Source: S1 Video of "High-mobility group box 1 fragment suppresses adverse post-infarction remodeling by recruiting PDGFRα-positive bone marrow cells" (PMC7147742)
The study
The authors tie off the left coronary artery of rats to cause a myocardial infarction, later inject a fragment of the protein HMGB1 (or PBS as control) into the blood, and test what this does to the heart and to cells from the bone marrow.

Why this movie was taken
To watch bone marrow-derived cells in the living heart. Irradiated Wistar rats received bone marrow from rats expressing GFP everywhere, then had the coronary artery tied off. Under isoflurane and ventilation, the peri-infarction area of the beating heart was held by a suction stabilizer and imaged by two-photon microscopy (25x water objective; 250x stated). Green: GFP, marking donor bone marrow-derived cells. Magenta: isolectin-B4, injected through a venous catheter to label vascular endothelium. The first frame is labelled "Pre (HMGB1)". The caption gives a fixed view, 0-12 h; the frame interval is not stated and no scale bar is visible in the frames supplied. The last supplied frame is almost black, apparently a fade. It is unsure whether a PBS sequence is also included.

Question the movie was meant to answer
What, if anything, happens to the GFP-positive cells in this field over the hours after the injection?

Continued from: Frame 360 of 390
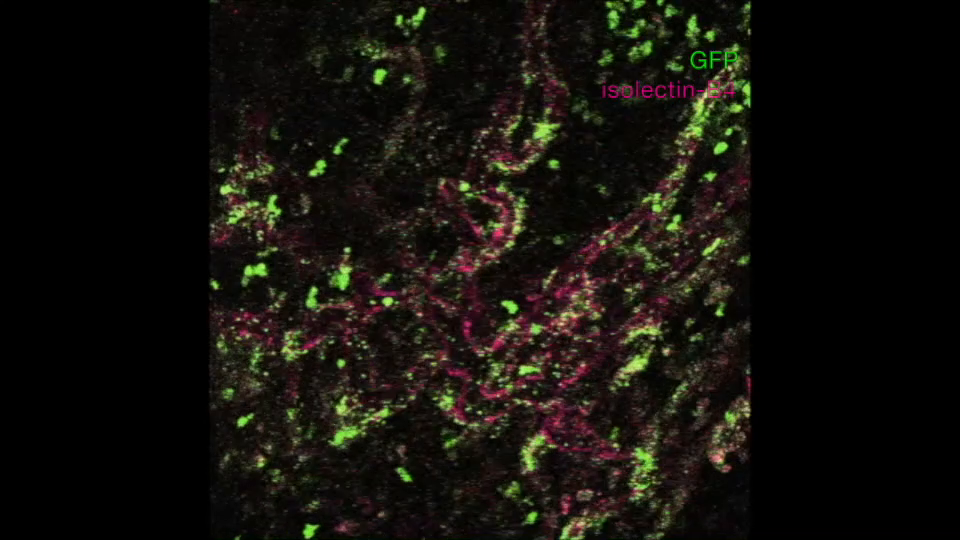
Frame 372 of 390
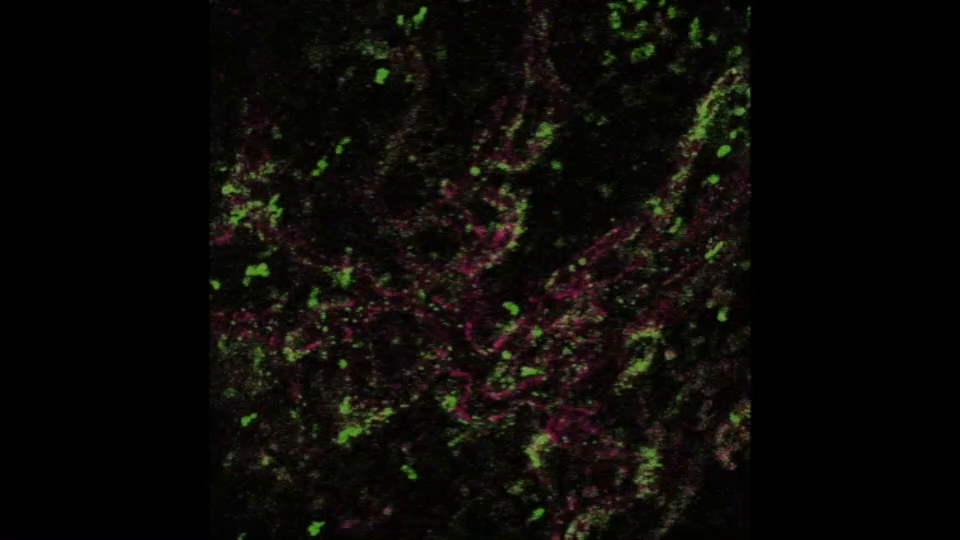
The border zone still holds its donor-derived cells up to the moment the recording starts to fade out. The GFP-positive cell in the lectin-labelled capillary left of the hook is gone by the next view, so it was probably passing through or only briefly caught.

Along the branch of the upper-right vessel, the same pair of GFP-positive bodies stands low, then high, then low again, and the round cell at the top of the hooked vessel's loop rises and falls with it. Both return to their starting places with each beat while the lectin-labelled walls hardly move. They are probably cells rocked by pulsing blood in segments with little net flow, not successive arrivals.

The upper-right crowd, the bean-shaped cell and the oval cell beside the vessel hold position, as attached or tissue-resident cells would. GFP and isolectin-B4 dim together across the field, so neither cell loss nor failing perfusion is implied.

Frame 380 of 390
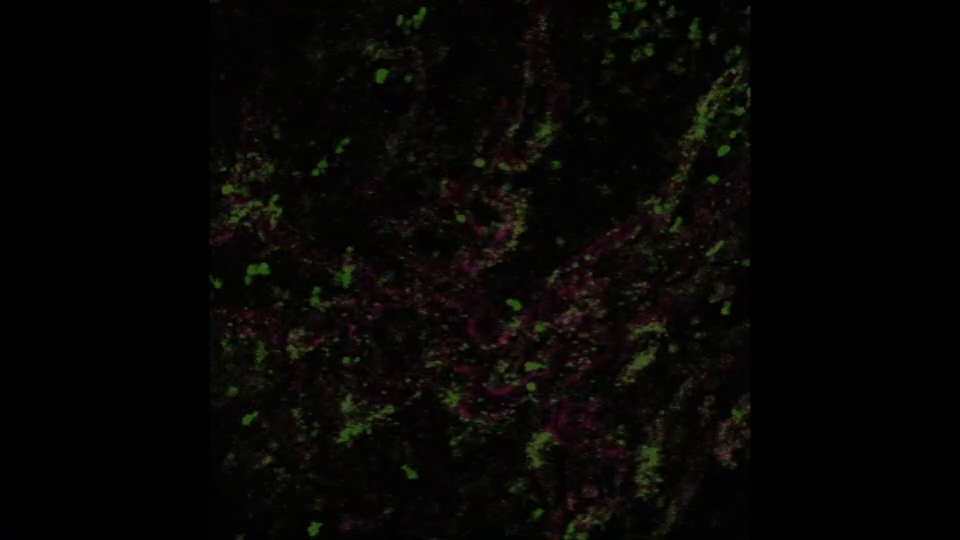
Twelve hours after injection, blood still moves donor cells in the border-zone capillaries as the picture darkens. A round GFP-positive cell stands beside the GFP-rich patch, and one image later a similar cell is on the lectin-labelled capillary just below the wedge-shaped donor cell, about four cell widths away. Another appears inside the loop below the hook, while the round spot to the left of the wedge-shaped cell is gone. They are probably leukocytes passing or briefly caught, but single sightings cannot show arrest or homing.

The pair in the branch of the upper-right vessel and the round cell at the top of the loop go on shifting back and forth with the beat, farther than their surroundings, and so are still being rocked rather than carried away.

The wedge-shaped and bean-shaped cells and the upper-right crowd hold their positions, consistent with retention. The general dimming is the fade-out, not cell loss.

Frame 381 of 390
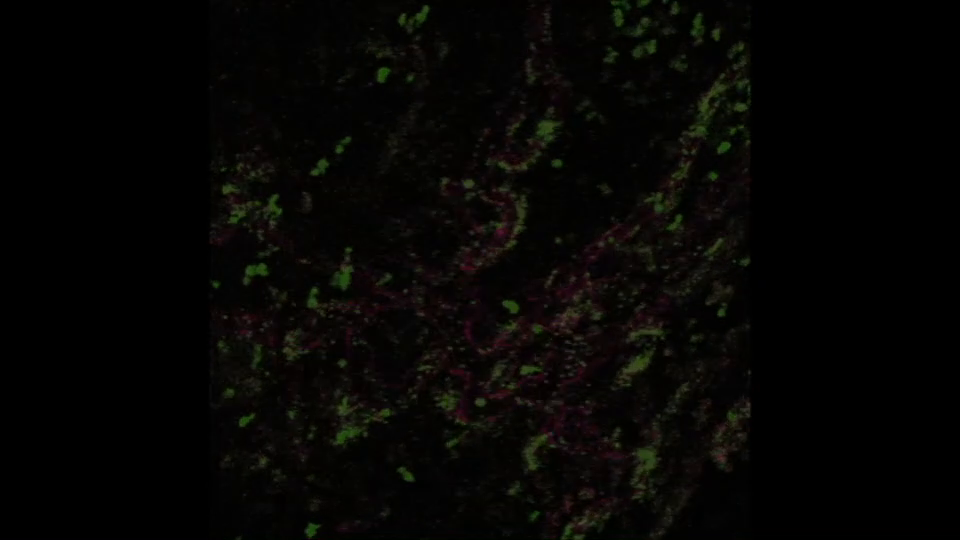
Blood-borne donor cells are still moving in the border-zone capillaries at the very end of the twelve-hour recording. The round GFP-positive cell just below the wedge-shaped donor cell is no longer there, and a similar one is again beside the GFP-rich patch, where one stood two images before. A single leukocyte shuttling along the labelled capillary would look like this, as would separate cells passing in turn; a steady one-way roll would not.

The cell inside the loop below the hook has gone from its place, so it was not arrested there. The round cell at the loop's top has dropped back to its resting place, as it does after each beat. The wedge-shaped and bean-shaped cells and the upper-right crowd stay put, as held cells should.

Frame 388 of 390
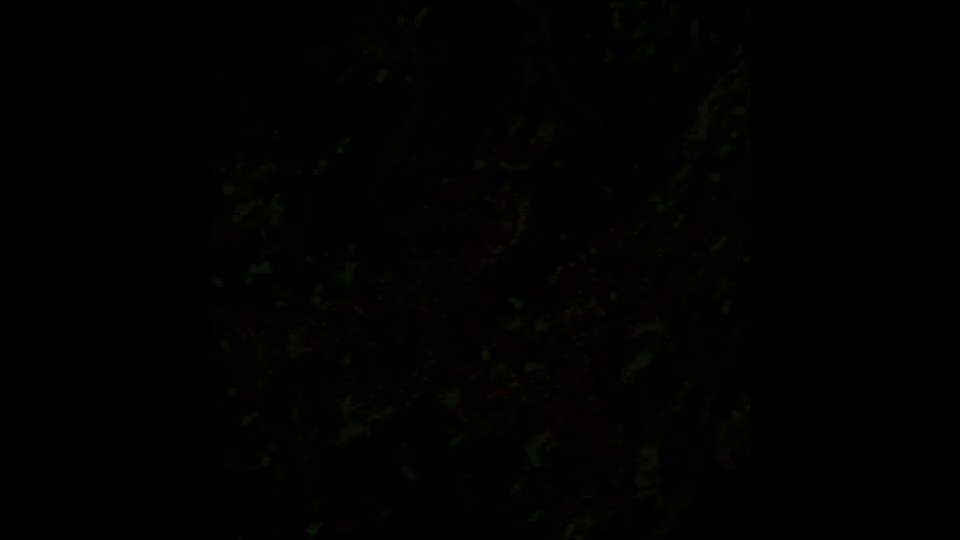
Blood-borne donor cells keep appearing along the border-zone capillaries until the picture goes nearly black. The round GFP-positive cell beside the GFP-rich patch is gone by the next view, when a similar one again stands just below the wedge-shaped cell; then that one is gone too. Others show beside the descending capillary, then left of the wedge-shaped cell. These returns fit one cell moving to and fro or several cells in turn, but they do not keep the rhythm of the beat, so the two cannot be told apart. The round cell at the loop's top goes through one more beat-timed rise and fall while its neighbour stays put.

The bean-shaped and wedge-shaped cells hold their places, as does what remains visible of the upper-right crowd, consistent with attachment or residence in tissue. GFP and isolectin-B4 vanish together in the fade, so nothing is dying or losing flow. The movie shows donor cells held, rocked and passing; that the HMGB1 fragment recruited more remains an inference, especially without a visible PBS control.

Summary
In the border zone of a rat infarct, blood delivers marrow-derived cells through microvessels; some pass on, some are rocked in place, and others are held on the endothelium or in the tissue. Before injection (frames 32-123), GFP-positive donor cells already lined the central vessel or lay beyond it, while specks and a few donor cells moved in the blood.

At 6 h (clearest at frames 151-238), compact donor cells were held beside the central fork and granular GFP-bearing patches lay along capillaries. Single donor cells were pushed through the capillaries in pulses; one rod-shaped cell can be followed from left of the large patch to the loop at the right (frames 157-190). At 12 h (frames 269-388), more dispersed donor cells were held, including a crowd at upper right, and a few were rocked to and fro by each beat. Within each recording, the held population neither clearly grew nor shrank.

The three recordings are short. The tissue sways with a rhythm of about three to four distinct images, probably the heartbeat, so each stretch probably lasts only seconds; a similar rat heart was filmed at 15 frames per second (PMC6207786). The lasting changes therefore fall between recordings. Activated endothelium capturing leukocytes would explain them, but capture, crossing of the endothelium and cell identity were not seen.

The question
Partly. GFP-positive cells are present at every time, and their pattern changes after injection: compare frame 32 (before), frame 192 or 238 (6 h) and frame 360 (12 h). A rough automatic count of stationary compact GFP-positive bodies gives about 40 before, 70 at 6 h and 75 at 12 h, which fits homing into injured heart. Within recordings, some cells hold position while others pass or rock (frames 157-250 and 269-388).

Net accumulation caused by the fragment is not proven. The count comes from one field, depends on brightness and sharpness, and may include autofluorescence or several spots in one cell. Vessel geometry differs greatly between recordings, and some baseline cells disappear, so depth or field may have shifted. With no identifiable PBS sequence, neither infarct healing nor repeated imaging can be separated from an HMGB1-fragment effect.

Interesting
1. At 6 h donor cells advanced through capillaries in pulses, but at 12 h one round cell on the hooked vessel and a pair in a branch of the upper-right vessel rocked with every beat and returned to the same place (frames 269-387). The movement is clear; its cause is a guess. Blood may surge in segments whose outflow is narrowed or plugged, although different segments are being compared and depth could exaggerate the smaller movement. A perfusion tracer with imaging timed to the electrocardiogram, over minutes, would test this, and would also show whether the held cells crawl, which seconds of recording cannot.

2. Granular GFP-bearing profiles ran along capillaries, often with lectin signal (frames 139-250). They could be perivascular macrophages that bind isolectin-B4, or autofluorescent muscle. I am moderately sure of the pattern and unsure of identity. Spectral imaging of hearts lacking GFP, then staining the same region for CD68, CD31 and a pericyte marker, would separate these.

3. At 12 h, a donor-cell crowd occupied tissue with little labelled endothelium (frames 269-360). Leukocytes may be gathering in poorly perfused, injured muscle, or vessels may lie outside the plane. The crowd is clear; its cause is a guess. Depth stacks with a perfusion tracer, followed by CD31, neutrophil, macrophage and cell-death staining, would test it.

